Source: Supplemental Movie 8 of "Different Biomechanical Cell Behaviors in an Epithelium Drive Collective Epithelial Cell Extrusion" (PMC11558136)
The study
The authors mix epithelial cell lines with different mechanical properties in culture and follow how the populations arrange themselves. One line is MDCKII (dog kidney) carrying doxycycline-inducible GFP-aPKCi, which overexpresses the polarity protein atypical protein kinase C iota. The other is wild-type MCF-10A (human mammary epithelium).

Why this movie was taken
It follows the mixed culture at a later stage, listed as four days post-seeding. The monolayer is MCF-10A (about 90%) mixed with 10% MDCKII-GFP-aPKCi cells, in MCF-10A medium. No inhibitor is mentioned for this movie. It is a single phase contrast panel in grey; bright and dark reflect optical differences, not a fluorescent marker. The GFP channel is not shown and no label in the frames marks which cells are which type. One frame every 10 min; 397 frames, so about 66 h if every file frame is one time point. No clock is printed. Scale bar 100 µm.

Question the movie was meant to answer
How do the shape, size and position of the cell groups, and the arrangement of the cells around them, change over time, if at all?

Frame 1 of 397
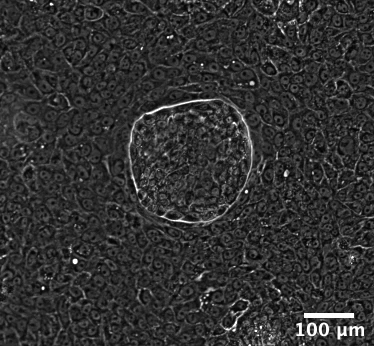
Two epithelial populations share this sheet and have already separated. A compact island, roughly 245 µm across, sits within a continuous monolayer. The island is probably a clone-like group of MDCKII-GFP-aPKCi cells and the surround MCF-10A, judging from the 10:90 mix and the different cell textures, although no marker confirms it here.

In epithelia generally, cadherin junctions hold neighbours together while actomyosin pulls on those junctions. Where two populations differ in adhesion or contractility, tension along their shared border can shorten it, rounding the group and limiting mixing. aPKC iota helps set apical-basal polarity and can influence junctional actomyosin, so overexpressing it may change that balance. The movie tests whether the resulting arrangement is stable or still evolving.

At the start, the island's cells are small and crowded, with outlines that overlap optically, suggesting a taller or partly layered group. The surrounding cells are flatter and broader, with clear nuclei and nucleoli. The border is smooth and gently curved with blunt corners, consistent with a tensed interface, and its bright phase edge suggests a step in height; neither measures force. Next to it, especially along the upper side, surrounding cells lie stretched parallel to the border, as if wrapped around or compressed by the island.

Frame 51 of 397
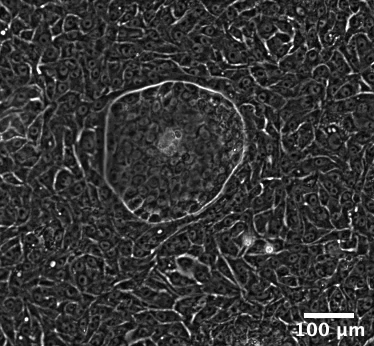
The island is expanding as a coherent group rather than contracting or mixing into its surround. Over about 8 h it widens from about 245 to 280 µm, roughly a quarter more area, mostly in the second half of the interval, and no cells are seen crossing the border. Many of its cells now look broader, with clearer nuclei, so spreading of the crowded group probably contributes. Division may add to it, but no mitoses can be followed clearly here.

The border stays smooth and convex, yet its flat sides and corners shift: the flattened upper edge becomes arched while the side facing the island's drift straightens. A tensed boundary pushed unevenly by moving neighbours could do this. Nearby surround cells still lie along the island, and farther out many cells develop bright, elongated edges, suggesting active shape change. The surround shifts the same way sideways by about 20 µm, so part of the island's displacement is shared flow or stage drift.

Inside the upper part of the island, a dark, bright-rimmed crevice about 50 µm long is open from roughly 3.2 to 4.7 h, then closes within 10 min. A raised, blurred patch forms near the centre later. Small fluid-filled domes or lumens that open and collapse fit both; piled-up or extruding cells could also make the patch.

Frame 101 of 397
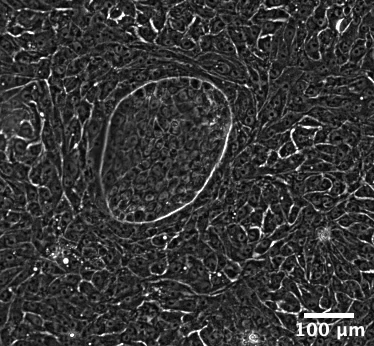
The island has stopped expanding and is being reshaped from nearly round to oval, still without visible mixing. It grows slightly for the first few hours, then narrows, ending roughly 5–10% smaller in area than at the start of this interval. Its long axis is now about 1.4 times its short one. The earlier expansion therefore did not persist.

The border flattens along both long flanks, most clearly on the lower right, yet remains smooth and continuous. Meanwhile the surround cells align into bands several cells deep, curving over the island's top and running along its sides. Probably these crowded, motile cells are squeezing the island anisotropically while a cohesive, tensed border keeps it intact. Active elongation of the island, with neighbours passively aligning, could look similar. Its cells again look small and closely packed, which favours compression.

The raised central patch shrinks and is gone by the end, fitting cell extrusion or dome collapse.

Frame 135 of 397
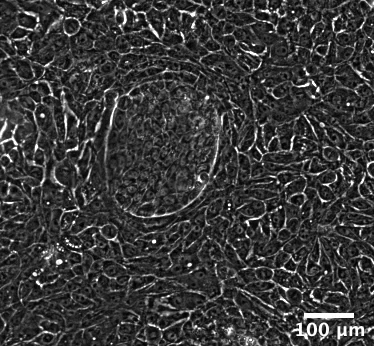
The island keeps shrinking but loses its slanted, elongated shape. Over about 5.7 h its footprint falls by roughly 10–15%, and the long-to-short axis ratio relaxes from about 1.4 to 1.25. The right flank moves inward most and the lower end retracts, while the upper edge nearly holds its place. Uneven crowding by the surround, plus border tension, could do this; the loss of elongation argues against sustained active stretching by the island.

The border also stops being one uninterrupted line. Kinks appear at the lower corners, and at the lower left the edge breaks, then re-forms further inside, cutting off the corner. Surround cells may be wedging in or overlapping island cells there, but without the GFP channel their identity is unknown. In the last 20–30 min the upper-left corner dents too, where a surround cell rounds up against it, probably entering mitosis.

An island cell just inside the lower-right border rounds up at the same time, and a bright line soon appears beside it, so the island is probably still proliferating as its footprint falls. Surround cells still lie along the flanks and arch over the top, and the two populations remain largely separate.

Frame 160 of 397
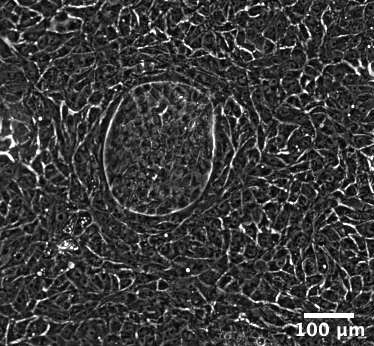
The island has nearly settled in outline while its own cells go on dividing. Over about 4 h it goes from roughly 227 × 277 to 223 × 269 µm, only about 4% less area, with the axis ratio still near 1.2. Inward push and the group's resistance may now be close to balance.

Inside, at least four cells round up, darken within a bright halo and are then split by a bright line into two smaller cells, each within about 30–50 min. That is the phase-contrast course of mitosis. Adding cells to a footprint that does not grow should crowd the group, and probably thicken it unless cells are lost.

The border partly repairs itself. The lower-left corner, broken earlier, rejoins into a smooth curve, and the dent at the upper left is gone within about 20 min, so neither grew into visible mixing. A cohesive, tensed interface could heal this way, though overlapping cells sliding apart would look similar. The right flank straightens, while the upper-right corner becomes indistinct.

Surround cells curve along both flanks and beneath the island more evenly, suggesting a fuller wrap. Farther out some also round up, probably for mitosis, so proliferation may feed crowding on both sides of the border.

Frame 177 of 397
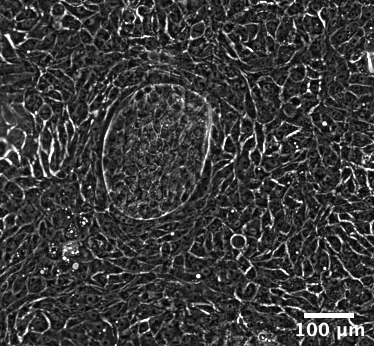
The island has not settled after all: the plateau gives way to another skewing. Over about 2.8 h its length holds near 270 µm, but the lower-right flank moves inward while the lower-left end reaches slightly further down. The group becomes a tilted egg, perhaps 5% smaller in area. Uneven crowding by the surround against a cohesive border could explain this, as could the island's own cells rearranging.

The island's cells keep dividing as the footprint falls. The clearest rounds into a bright ring over about 20–30 min, and by the next frame a bright line separates two daughters; two others divide nearby and beside the left border. Once the daughters flatten the bright marks fade, leaving small, tightly packed cells. With division continuing inside a shrinking outline, thickening is probably part of the shape change.

The border repairs itself again. The indistinct upper-right corner, where the flank first buckles inward, rejoins late in the interval as a narrower point. The flank below it keeps a broad, doubled rim, probably cells overlapping or a sloping height step. No lasting mixing is visible. Surround cells form clearer curved layers over the upper left and beneath the island, while scattered cells round up, probably to divide.

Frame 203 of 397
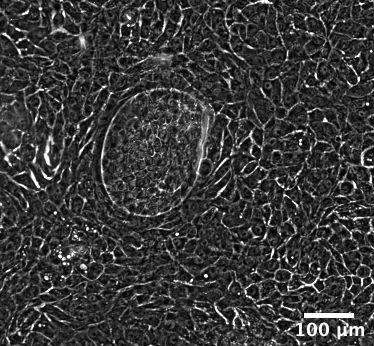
The island is still shrinking, but slowly, and its outline is rounding more on one side than the other. Over about 4.3 h its length falls from about 270 to 257 µm, and its footprint by perhaps 5–10%. The lower-left corner, kinked at the start, smooths into an even curve within the first 1.5–2 h and stays that way, as expected if border tension evens out local irregularities.

The right flank instead flattens and leans inward toward its lower end, leaving a pointed upper-right shoulder. Its doubled rim, now a long band, probably reflects island and surround cells overlapping, or a sloped edge. A large rounded cell sits just outside it by the end, among elongated neighbours, but does not visibly enter the island.

Island cells remain small and packed, and about three more round up and are split by a bright line within 30–40 min, so proliferation continues while the footprint falls. Thin surround cells still hug the left flank, while many cells farther right look broader and more polygonal, so crowding there may be easing, though focus could contribute. Segregation persists.

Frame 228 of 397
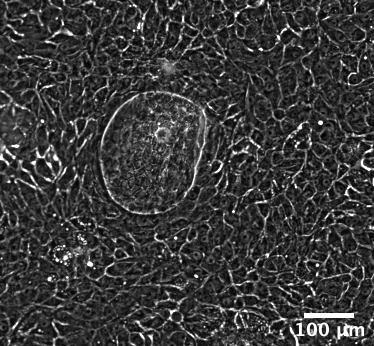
The island keeps shrinking slowly, and its border recovers from dents made by dividing neighbours. Over about 4.2 h its length falls from about 257 to 247 µm while its width barely changes, so the footprint drops by roughly 5% and the group becomes slightly rounder.

The large surround cell lying against the lower-right flank rounds up fully at about 2.7 h, pressing a notch into the border, and two smaller cells lie in its place 10–20 min later. A second surround cell swells at the lower corner and divides at about 3 h, with a bright line between its daughters, while the border runs straight past it. Both daughter pairs flatten within the next 10–20 min, and a single, continuous edge re-forms. Mitotic rounding therefore explains these dents, and their quick recovery fits a tensed, cohesive interface; no lasting mixing follows. At least two island cells also divide in this interval, so both populations are proliferating. The doubled rim narrows and persists mainly higher on this flank, as if overlap is resolving.

Late on, a ring-like structure roughly 25–30 µm across appears in the island's upper centre, perhaps neighbours closing around an extruding cell or a small dome, a possible outlet for crowding.

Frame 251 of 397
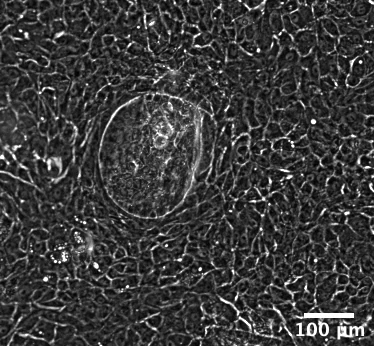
The island's shrinkage has almost stalled. Over about 3.8 h its length stays near 250 µm while its width slips from roughly 212 to 205 µm, a change close to measurement error, so inward push and the group's resistance may again be near balance.

The right flank is still remodelling. Its border offsets midway, rejoins within about 40 min, then ends as a broad, diffuse double rim. Surround cells there, polygonal and disordered at first, become long and parallel to the border. By the end, a curved line springs from the upper-right corner, enclosing a thin crescent outside the rim. This is probably a surround layer wrapping the flank, though low island cells spreading beyond a taller edge would look similar.

Inside, the upper ring persists for hours and is joined by a second ring and other bright patches nearby. That weakens my suggestion of a single extrusion and favours small fluid-filled domes or lumens, which MDCK cells commonly form, or repeated local piling-up. A separate, brief ring in the lower left, in the last 20–30 min, ends with a bright line across it and is more probably a dividing cell.

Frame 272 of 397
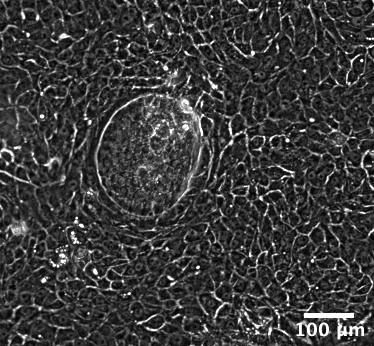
The island has stopped shrinking for now. Over about 3.5 h it stays near 210 × 245 µm, with differences from before within measurement error, so the balance suggested last time holds.

Its right flank relaxes outward. The curved line enclosing the thin crescent breaks up within about 1–2 h, so that layer was not a stable wrap. The flattened edge then bows into a smoother convex arc and the pointed upper-right shoulder becomes rounder. Border tension evening out curvature as local pressure eases would do this, although island cells pushing outward could too. Elongated surround cells still line this flank, and those above the island form clearer parallel bands.

Just inside the upper-right border, two bright, rounded bodies grow from small specks and persist, the upper one reaching the edge. They are probably dying or extruding cells, possibly at a strained corner, but no detachment is visible. The central rings fade yet remain, with another forming lower down, which still favours small domes or lumens.

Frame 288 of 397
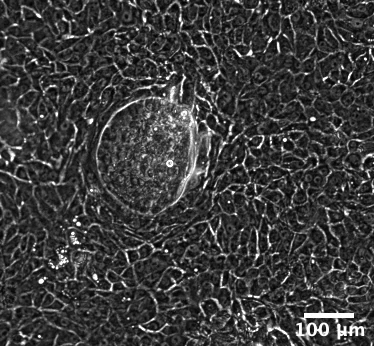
The island is shrinking again, so the balance proposed last time was only a pause. Over about 2.7 h it goes from roughly 210 × 245 to 197 × 235 µm, about 10% less area. The right flank retreats gradually, somewhat faster near the end, undoing its outward bow; the left border barely moves. Uneven crowding or the island's own contraction could cause this. Its rim broadens into several parallel lines, as a sloped or layered edge would. The blurred shapes passing just outside it in the last 20–30 min change place from frame to frame, so they are probably loose cells above the layer rather than piled-up surround cells.

At the retreating upper-right corner, adjacent surround cells swing from slanted to nearly perpendicular to the border, as if pulled by it, though shear between neighbours would look similar.

The central rings give way to speckled texture, fitting dome collapse. The upper corner body swells into a hollow ring, then shrinks, resembling a blister or swollen dying cell more than completed extrusion. A bright sphere now on the island probably drifted in, since a similar one first appeared outside. No mixing is visible.

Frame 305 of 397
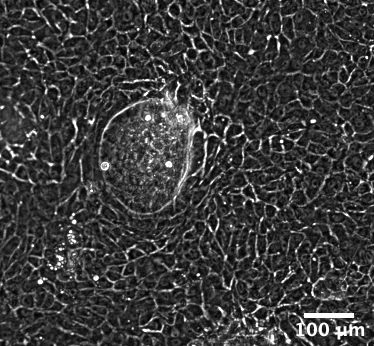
The island narrows again, now drawing in from both flanks. Over about 2.8 h its width falls from nearly 200 to about 185 µm and its length slightly, to about 230 µm, roughly a tenth less area. Compression by crowded neighbours or contraction by the island itself could do this, and cell loss may contribute.

A hollow sphere inside the island's upper part grows from a speck to a ring about 30 µm wide in roughly 1.2 h, then vanishes within about 20 min. This could be a dying cell ballooning and bursting, or a small fluid-filled dome collapsing. A compact, bright, rounded body also forms nearby and persists, perhaps a dying cell. The sphere on the left border appears from one frame to the next after an out-of-focus body passes, so it probably settled there.

Surround cells outside the right flank become sharply outlined, and some of their junctions converge on a pointed upper-right shoulder, suggesting a locally pulled border. The rim stays layered but narrows, with no visible mixing.

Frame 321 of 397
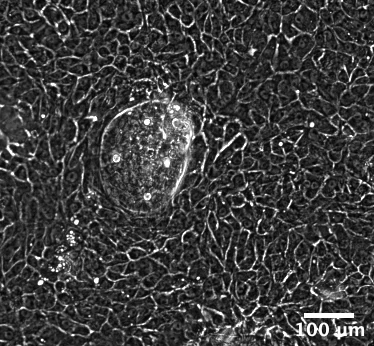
The island's inward movement slows and its border redistributes, rather than drawing in from both flanks as before. Over about 2.7 h it goes from roughly 185 × 232 to 183 × 226 µm, a loss close to measurement error. The lower-right flank still moves in about 10 µm, while the pointed upper-right shoulder persists for about 2 h and then rounds. Its converging surround junctions become less distinctly anchored there, as expected if a local pull relaxes, although cell rearrangement could do the same.

The doubled rim narrows to one line low on this flank, probably as overlap resolves. Just above the island, the elongated parallel cells lose their order and bright granules appear, perhaps from blebbing or dying surround cells.

Near the upper-right border, a compact body opens into a persistent ring, fitting a swelling dying cell or small dome. The left-border sphere disappears and others appear over the island, one first out of focus, which supports loose, settling cells rather than local extrusion. No mixing is visible.

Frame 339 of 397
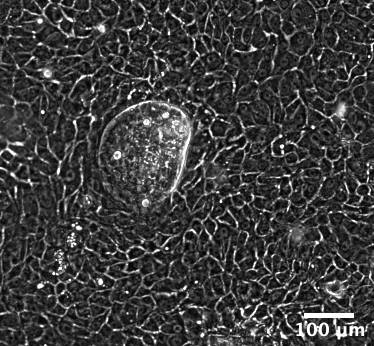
The island seals its damaged upper-right corner and draws in at its lower end. Over about 3 h its width stays near 185 µm while its length falls from about 226 to perhaps 215 µm, though the fading lower border makes that estimate uncertain. Its bright rim weakens there, so the height step may be softening or surround cells may be overlapping it.

At the upper right, the interrupted border becomes a continuous arc by about 1.5–2 h, again consistent with a cohesive, tensed interface. The right flank straightens and slants inward toward its lower end, making the group more egg-shaped. Surround cells beside it elongate along the border, while junctions converge on the lower-right corner, possibly pulled by it.

The ring beneath the repaired corner flattens, then breaks into granules in the last half hour, fitting a collapsing dome or dying cell. The blurred patch above the island also clears. Out-of-focus bodies drifting over the surround support loose cells overhead. The two populations remain separate.

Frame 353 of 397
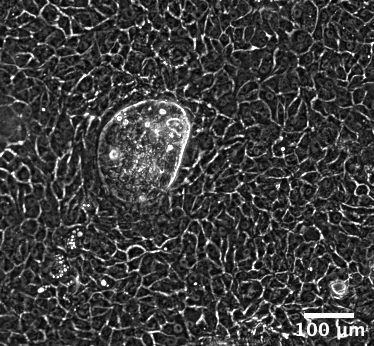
The island is nearly holding its size while its lower end rounds off. Over about 2.3 h its width stays near 185 µm and its length falls to roughly 206 µm. Part of that fall may simply reflect a clearer reading, because a faint curved lower border is now traceable. The lower-right flank moves in slightly, roughly 8 µm, and its doubled rim narrows to nearly one line, probably as overlapping cells resolve. The repaired upper-right corner stays sealed, so the mend was durable.

I read the ring beneath that corner as collapsing, but a clear outline is back within about 20 min and persists for over an hour before becoming lobed. A small dome that refills, or cells remodelling around a blister, fits better than one dying cell bursting. Compact bright bodies accumulate below it along the right flank, probably dying cells, though settled debris is possible.

Surround cells still line the left and upper borders, and no mixing is visible.

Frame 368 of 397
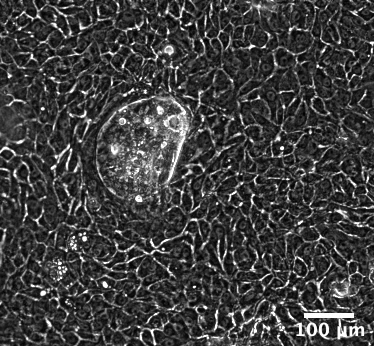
The island holds its size while its upper-right corner weakens again. Over about 2.5 h it stays near 185 × 206 µm, so compression by the surround and the group's resistance may be close to balance. Its lower-right flank stays nearly straight.

The mended corner, which I called durable, becomes angular by about 1.3 h, and its rim is faint and layered by the end. The ring beneath it clears into an oval, turns granular, then re-forms smaller against the border. That repeated recovery still favours a small dome or blister over one dying cell, and it may be distorting the border locally, though overlapping cells could also blur the edge. The lower-left border sharpens, but the lower-right corner remains indistinct.

In the surround above the island, a bright body emerges within about an hour and rounds into a persistent sphere. It is probably a dying or extruding cell, but a settled loose cell is possible. No mixing is visible.

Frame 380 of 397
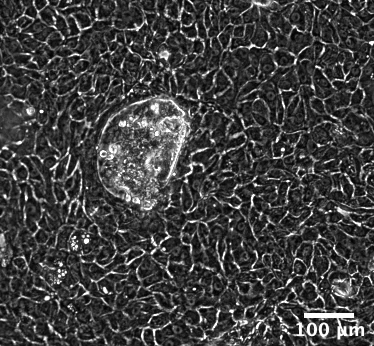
The island still holds its overall size while bright, round bodies gather on its lower and left edges, most probably loose cells settling from above. Over 2 h its width stays near 180 µm. The lower end reaches perhaps 5–10 µm further, mostly because bodies collect there: one sits on the lower border throughout, another appears beside it from one frame to the next at about 1.5 h, and by the end they form a short chain ending in a lobed cluster across the faint edge. Spheres arrive just as abruptly at the left border. Such arrival, within 10 min and with no rounding seen beforehand, fits settling better than crowding-driven extrusion, though extrusion or local death may contribute.

The upper-right rim, faint earlier, sharpens into an angular line, while the flank below becomes broader and beaded. The ring inside that corner stays round for most of the interval, then turns lobed, so the blister is probably deforming again. Above the island, the surround sphere becomes irregular and smaller, favouring a dying cell. No mixing is visible.

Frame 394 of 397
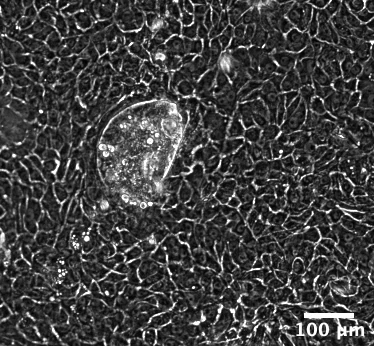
The island narrows again along its right flank while its lower border loses definition. Over about 2.3 h its width goes from roughly 180 to 170 µm; its length barely changes. The upper-right corner buckles inward in the first 1–1.5 h, then becomes a short, thick edge, and the flank below drifts inward by about 10 µm. Its beaded, doubled rim sharpens early into one line, probably as overlap resolves, although a faint outer line reappears late near the corner. Lateral crowding or the island's own contraction could cause this.

The lower-left border, sharp at first, fades from about 1 h, so the height step may be softening or surround cells overlapping there. Mixing is not visible, but this stretch cannot exclude it. The lobed lower cluster resolves into separate spheres, and similar bodies drift over the surround, which further supports loose cells rather than local extrusion. The corner ring rounds up again, as a refilling blister would.

The island now covers a little over half its starting area, still largely segregated.

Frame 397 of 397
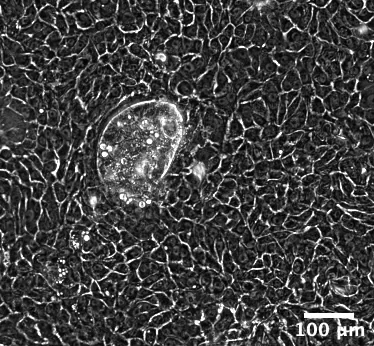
The island keeps its size over this last half hour, near 170 µm wide and still a little over 200 µm long, while its upper-right corner rounds off again. The short, thick edge there becomes a smooth arc and the faint outer line disappears, as expected if border tension evens out a kink or an overlapping cell slides away. The lower border stays indistinct, so mixing there still cannot be excluded. The corner ring persists, slightly more oval.

One out-of-focus body travels past the right flank at roughly 75 µm per 10 min, much faster than cells migrate within an epithelium. It is almost certainly loose above the layer, which fits the bright bodies on the island's edges having settled from above.

Over the whole movie, the island expanded for about 10 h, then shrank in bouts to a little over half its starting area, or about 40% of its peak. Its cells visibly divided during much of the shrinkage, so the group probably became denser and thicker, although some cells may also have been lost. Repeated border repair and persistent segregation fit a cohesive, probably tensed interface within a crowded surround, though contraction by the island could contribute.

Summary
Two epithelial populations, probably an MDCKII-GFP-aPKCi island within MCF-10A, were already separated at the start and remained largely so for 66 h. In epithelia generally, cadherin adhesion and actomyosin tension along a shared border can limit mixing and smooth its shape. That fits the repeated repair of kinks here, often within 1–2 h, and within about 30 min where a dividing surround cell had dented the edge. Tension was not measured.

The island first spread, from about 245 to 280 µm wide by 8 h, peaking near 11 h at about a third more area. Around 17 h it became oval (axis ratio about 1.4) as surround cells aligned in curved bands around it. It then shrank in bouts, with pauses at roughly 20–27, 33–45, 51–54 and 57–63 h, ending near 170 × 208 µm: a little over half its starting area and about 40% of its peak. Island cells visibly divided while the footprint fell, so denser packing and thickening probably absorbed much of the loss; crowding by the surround, contraction and some cell loss may also contribute. Meanwhile the surround changed from flat cells with faint borders to bright-edged polygons, consistent with growing density. Late on, the island's interior became granular and its lower border faded.

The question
The movie answers this partly. The island grew, then shrank to about half its starting area, changing from a rounded square (frame 1) to a wide, arched group (51), a clear oval (101), a tilted egg (177) and a small egg (353, 397). It shifted sideways, especially early, partly through shared flow or drift. Surround cells formed curved layers around it (101–272); by the end these persisted mainly on the left and upper-left, while polygonal cells bordered the right (353, 397). The border stayed mostly continuous. One island cannot show how groups generally behave, cell types are unmarked, mixing at the faint lower border cannot be excluded, and the cause of shrinkage remains unresolved. A second island, in the study's DNA-dye movie at the same stage, also shrank, by roughly 40% in 18 h, as its nuclei packed together.

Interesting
1. The island shrank asymmetrically. From 29 to 66 h its left border moved only about 10 µm, much as the surround drifted, while its right flank retreated about 55 µm, some 10 µm of it shared drift. I am fairly confident of the asymmetry, not the cause: uneven crowding or local border contraction. Velocity mapping, traction microscopy and laser cuts on both flanks could separate these.

2. Island cells kept dividing while the footprint fell. Between about 22 and 37 h at least nine rounded up and split (for example frames 143–146 and 162–166) as the area dropped by about a fifth. I am confident of the divisions and moderately confident that the group thickened. The study's ten-day cluster is three-dimensional, with its cells reported alive by caspase-3 staining; yet compressing MDCK layers also drives live-cell extrusion (PMC11378474), so loss is not excluded. Confocal stacks with GFP, nuclear counts, and mitomycin C added to one population at a time would test this.

3. A ring at the upper-right corner repeatedly deformed and re-formed over the last 12 h or so. It could be a small fluid-filled dome, as MDCK cells commonly form, locally disturbing the border. Confidence is moderate to low. Side-view imaging, with ouabain to block ion pumping, would test this.

